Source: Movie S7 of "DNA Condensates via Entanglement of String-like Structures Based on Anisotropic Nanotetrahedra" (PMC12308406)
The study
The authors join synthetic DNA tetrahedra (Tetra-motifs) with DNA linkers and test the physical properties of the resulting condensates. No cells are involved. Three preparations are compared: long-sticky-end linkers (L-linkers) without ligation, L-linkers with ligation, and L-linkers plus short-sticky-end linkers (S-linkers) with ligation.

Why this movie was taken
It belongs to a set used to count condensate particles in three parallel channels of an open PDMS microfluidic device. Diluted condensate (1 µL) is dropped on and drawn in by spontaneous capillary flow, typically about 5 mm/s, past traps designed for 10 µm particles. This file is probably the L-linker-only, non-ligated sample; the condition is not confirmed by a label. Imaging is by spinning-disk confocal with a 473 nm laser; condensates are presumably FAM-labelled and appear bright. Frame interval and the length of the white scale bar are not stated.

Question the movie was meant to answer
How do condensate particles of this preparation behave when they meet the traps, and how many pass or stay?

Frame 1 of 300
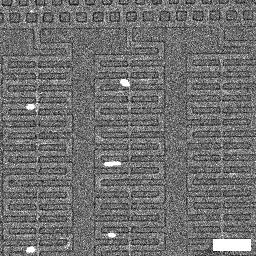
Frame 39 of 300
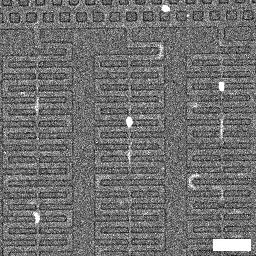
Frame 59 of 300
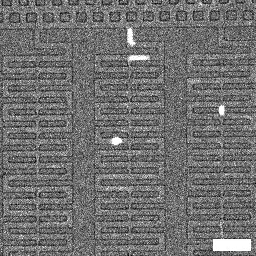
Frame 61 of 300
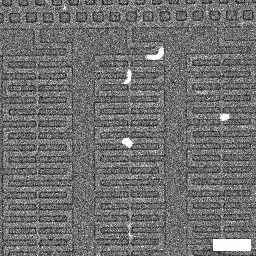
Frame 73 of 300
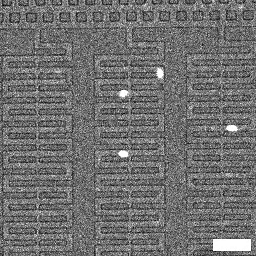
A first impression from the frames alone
A condensate apparently sheds a lobe when it first jams. A large condensate jams in the first gap while a lobe left in the row behind thins and separates by frame 26. The main body then covers about an eighth less area, yet crosses later gaps whole. If this was one body, its network failed locally under extension, which a hybridized network could do by unpairing sticky ends. A loosely attached second particle is an equally plausible source. The contrast with later intact crossings suggests a weak site or a pre-existing junction between two particles.

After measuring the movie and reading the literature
DNA blob loses a lobe at first trap
In one event, a soft particle of synthetic DNA jams in the first narrow gap of a flow channel, a lobe comes away down the bypass, and the main body is left about a fifth smaller in view with little further loss at the five later gaps where it could be measured.

Soft particles made of synthetic DNA strings were sent past narrow gaps, each with a bypass loop. The first reader saw one particle shed a lobe at its first gap. The tests that would settle why could not be run: the blobs are saturated, so neither brightness nor an internal junction can be read, and one event allows no comparison between preparations.

The event itself is there, in 1 of 14 tracked large particles in this movie. A single visible body jams in frame 22, a lobe points into the bypass row in frames 23-25, and by frame 26 two pieces are apart. The fragment later overtakes the main body.

The size of the loss needed correcting. Area rises with speed because of motion smear. In slow frames the parent covers 67 px and the later body 54 px, a loss of 19-22 % across four thresholds, a fifth rather than an eighth. The lobe in the jam is about 16 px, close to the deficit. Against this, the moving fragment reads 28-40 px, probably smear but not calibrated. At five later gaps the slow area stays 50-58 px, with a small drift from 54 to 51 px late on.

S4, a close-up captioned as the same preparation, gives one close parallel. Its body already carries a corner lobe before the gap, and the lobe comes off as the body is drawn through. Intensity agrees to 97 % across the separation, but the body had drifted down beforehand and the lobe fades later, so this is local support only. In S5, ligated, a piece also stays behind, confounded by a collision. No clean case was found in S8 or S9, where not every detector hit was viewed.

My reading is that an attached lobe came off at the trap's branch point (0.8), more likely at a weak site or loosely joined second particle (0.55) than by failure of one network (0.25). The pull of bypass flow is inferred from direction. Particles that touch and part do occur here (frames 109-111). Sticky-end unpairing is untested, and the paper explains cohesion by entanglement.

The text read and Figure 4 report squeezing, recovery and trapping, not lobe loss; Figures S7 and S8 could not be viewed. Breakage of soft composite bodies at branches is known, for example in tumour-cell clusters. What remains new is one clear event, with one parallel, in a DNA condensate.

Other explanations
1. Cohesive failure of one continuous network (about 0.25). For: one body seen before the jam; area falls by about 20 %. Against: little further loss at five measured gaps (though a smaller body may be strained less), and S4's lobe is visible before the jam. Sticky-end unpairing is untested; the paper attributes cohesion to entanglement, and disentangling would look the same. S5, ligated, also leaves a piece in the gap, but is confounded by a collision.
2. Separate small particle hidden behind or arriving with the body, never attached (about 0.1). For: particles touch and part, e.g. main frames 109-111, 102 px becoming 66 + 61 px, two particles seen apart before; the fragment's moving area exceeds the deficit. Against: none resolved in frames 10-22, and the area drop.
3. Smear, saturation or compression artefact (under 0.03 for the separation). A separate fragment is followed for over 10 frames.
4. A depth or focus change between inlet and channel lowering the apparent area (about 0.05, area loss only). The jam-plus-lobe area, measured inside the channel, agrees with the inlet value.

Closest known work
Nearest opened: PMC13197843 (passages), tumour-cell clusters dissociating in microfluidic capillary bifurcations. Same: a soft composite body comes apart at a branch. Differs: adherent cells, many clusters counted.
PMC12308406 (source, opened): same device and particles; squeezing, recovery and trapping only.
PMC6187458, PMC11164865 (abstracts only): immiscible droplet breakup at bifurcations or obstacles, governed by interfacial tension.
PMC10044877 (abstract only): sticky-end design and DNA droplet properties.
What is left as new: one clear event of a DNA condensate particle losing a lobe at a gap-and-bypass trap, with one close parallel. Six searches of titles and abstracts found no such case, which is a limited search.

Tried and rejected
Raw area comparison: rejected, area follows speed; replaced by slow frames and four thresholds.
Integrated intensity in the main movie: unusable, saturated; S4 used instead, with the drift and fading noted above.
Overlap-based split detector missed the main event because the fragment jumps about 14 px. A second detector found it at frame 25, with 4, 6 and 3 hits in S7, S8 and S9. Those inspected by eye were passing or touching particles, e.g. S8 frames 218-226 and 262-273, S9 130-135 and 196-204; the others were not all viewed, so absence in S8 and S9 is not proven.
S9: the jammed lower particle gains a lobe between frames 56 and 100 and has lost it by 138, which fits a second particle arriving and leaving, i.e. loose contact.
Rates: crude gap-column visits 53, 25 and 18; one event cannot support a comparison.
S4 frames 430-448: a second particle arriving, not a split.

